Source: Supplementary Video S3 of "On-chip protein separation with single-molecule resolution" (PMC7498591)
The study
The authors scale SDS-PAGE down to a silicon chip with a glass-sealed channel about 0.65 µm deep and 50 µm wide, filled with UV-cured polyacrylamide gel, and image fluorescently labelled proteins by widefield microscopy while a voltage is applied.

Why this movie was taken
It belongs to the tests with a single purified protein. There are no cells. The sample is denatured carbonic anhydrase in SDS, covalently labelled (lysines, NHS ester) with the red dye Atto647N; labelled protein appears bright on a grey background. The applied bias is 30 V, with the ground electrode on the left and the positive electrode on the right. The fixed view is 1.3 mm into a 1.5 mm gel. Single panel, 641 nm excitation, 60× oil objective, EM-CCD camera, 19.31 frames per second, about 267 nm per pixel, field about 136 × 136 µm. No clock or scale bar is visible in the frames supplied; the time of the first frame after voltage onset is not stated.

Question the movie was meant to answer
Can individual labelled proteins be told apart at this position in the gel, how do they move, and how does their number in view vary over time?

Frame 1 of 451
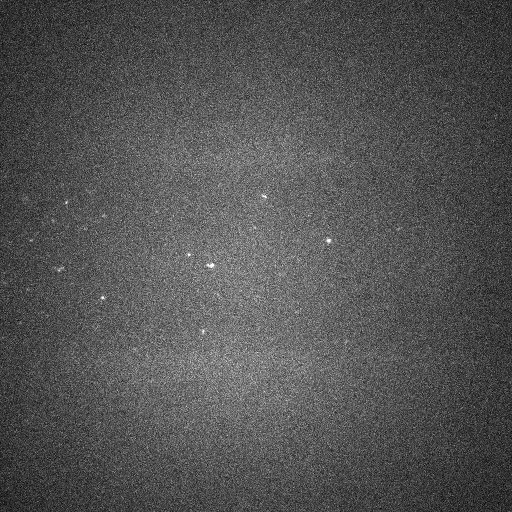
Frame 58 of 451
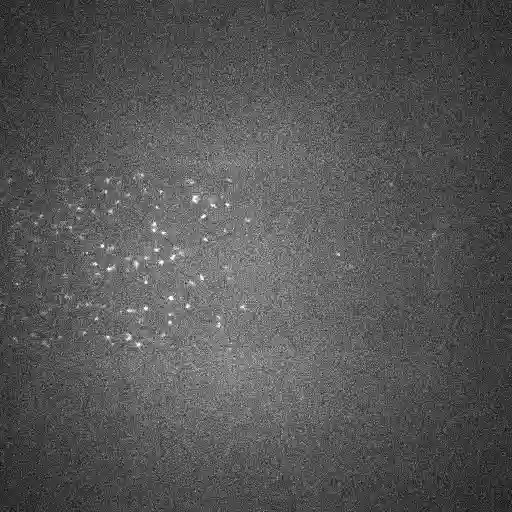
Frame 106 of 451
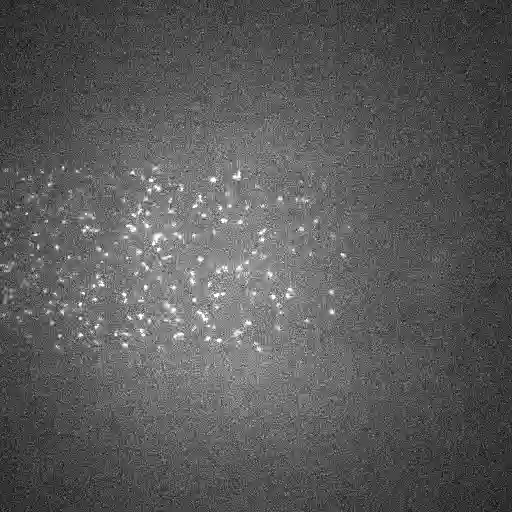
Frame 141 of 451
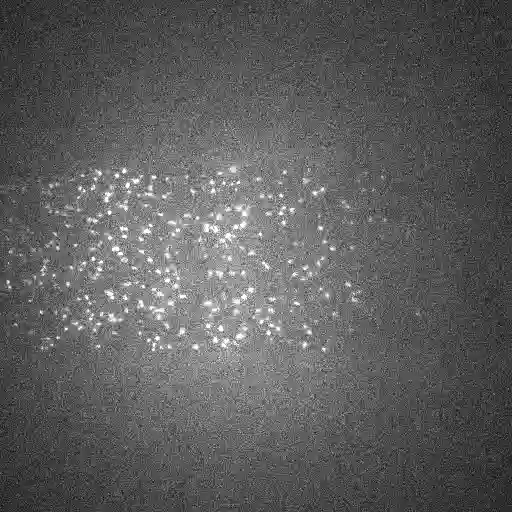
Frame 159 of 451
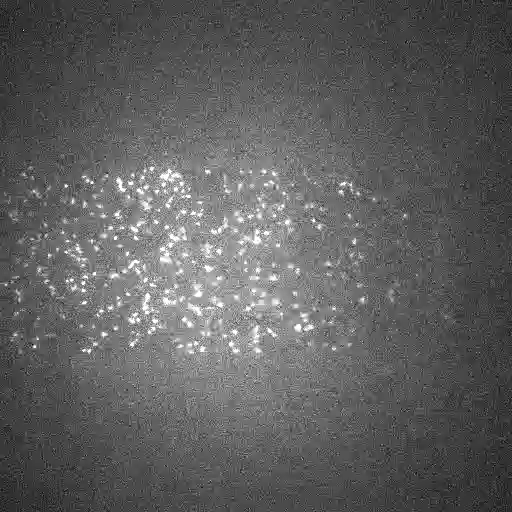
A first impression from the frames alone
Drift at a fixed position falls by roughly a quarter in about 23 s, faster than seems compatible with a steady decline since voltage onset. Seen: entry-side pace falls from about 13 to about 9.5 µm/s and mid-view pace from about 11 to about 8, although the bias is nominally constant. Chains followed for about 4 s slow by more than the along-channel gradient seems to explain, so later arrival of slower chains is unlikely to be the whole cause. Inference: travelling 1.3 mm at these speeds takes on the order of 100 s. If the same fractional decline had run since voltage onset, the starting speed would have been several times higher. The drop may therefore have begun recently, for example when this region came under continuous 641 nm light on silicon, when buffer ions or SDS ran down, when Joule heat changed, or when a conductivity front arrived. Part could also be sorting by arrival time, since chains reaching the same place later have lower mean speed by definition.

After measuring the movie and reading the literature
Later proteins pass the same spot more slowly
In one film, proteins crossing a fixed spot in a tiny gel moved about 35-40% more slowly after 23 seconds, probably mostly because slower molecules arrive later; any extra slowing fits a steady decline and need not have begun recently.

First, what could not be tested: no current trace exists in what I read, the film does not start at voltage onset, and time cannot be separated from place within tracks. This is one movie of one run; S4, the nearest companion, is flat in its entry bin and falls in the next.

The drop itself is real. Drift at a fixed place falls in 7 of 7 position bins. Cross-correlation gives -0.0232±0.0014 per s in ln speed, linked tracks -0.0189±0.0017. That is 36-42% over 23 s, not a quarter. A simulated movie with no decline gives zero.

What does it mean? An observer at 1.3 mm sees fast molecules first and slow ones last. Dot patterns tie the movie to the paper's clock at 64-88 s. In a static field, speed at one place then falls as one over arrival time, -0.013 per s. Sorting is likely because measured diffusion would make a band of about 12 µm, and it is about 50; the paper itself names uneven labelling. The lasting differences are inferred, not seen: residual speeds within tracks barely persist.

Sorting covers 57-70% of the drop. The decline is steeper than sorting in 7 of 7 bins, beyond 2 sigma in 5, and 0 of 9 sorting-only simulations reached it. So drive or mobility probably also fell with time. Against this, sorting alone would suffice if voltage onset came 22-33 s after the clock's zero, and the paper does not define that zero.

The reader's further step, that the decline must have begun recently, fails. Molecules averaged about 17 µm/s to get here and move at about 9, so they were faster earlier or upstream. A steady decline from time zero, with sorting, implies a path of 1.04-1.45 mm around the true 1.3 mm and a starting speed of 20-35 µm/s. The rate shows no break in the film. The published kymograph shows the place filmed from about 25 s, which weakens a laser just switched on. Recent onset is unneeded, not excluded, because speed also falls strongly along the view and that gradient could account for part of the transit.

No text or figure I saw reports the drop. Run-down at constant voltage is known in slab gels. The finding is mostly ordinary sorting, with a modest unexplained remainder.

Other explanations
1. Sorting in a static, spatially uneven field, nothing changing in time (about 27%). For: explains most of the drop; rescued by a clock zero 22-33 s before onset; track estimator exceeds it by only about 3 sigma. Against: power steeper than -1 in 7 of 7 bins; 0 of 9 simulations reached the slope. A 30 s shift would raise mean pace to about 29 µm/s against 9.3 locally, and move the CA/free-dye time ratio (74.5/47 = 1.6) further from Fig. 5's 69/50.6 = 1.4 (different chips, weak).
2. Decline that began recently: light, conductivity front, heat (about 12%). For: not excluded, since the local gradient could make up the transit time. Against: not needed; rate constant within the film; Fig. 4b shows the place being filmed from about 25 s, 39 s before frame 1, against 'laser just switched on'.
3. Pure time decline without sorting (about 5%). For: fits the slope. Against: band about 4 times wider than diffusion gives; implied path 1543-1895 µm, too long.
4. Tracking or compression artefact (about 1%). Against: three estimators agree in sign and the null simulation is flat.

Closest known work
PMC2892876 (opened, passages) is the nearest: DNA slab gels at constant voltage, current followed over time, exhaustion defined as a fall to 50%. Same: drive at constant voltage runs down. Differs: slab gel, DNA, tens of minutes, no single molecules.
PMC9459854 (opened, passages): field falls with time at constant voltage through ion depletion in electrophoretic deposition; no gel, no proteins.
PMC7498591 (source, opened): same movie; label-driven band width stated, speed change not.
PMC12771427, PMC7718224, PMC8807661: abstracts only; no matching measurement seen there.
Left as new: only the measured size of the fixed-place speed drop in this one run and its split against 1/t sorting. Seven searches found no report of it.

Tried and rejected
- Strict link radius (2.5 px): 207 segments, -0.020±0.005 per s; check only.
- Residual speed persistence in tracks: correlation 0.02-0.09. It gives no direct support for lasting mobility differences, though sorting leaves little spread at one place and time.
- Track fixed effects to split time from place: no power.
- Search for a break or curvature in the decline: none.
- S4 as a replicate: entry bin flat, against the finding; different protein, place and history. Its speed rises toward the exit, so S3's in-view slowing is not the same edge effect.
- Clock-zero shift: a 22-33 s shift removes the excess over sorting.

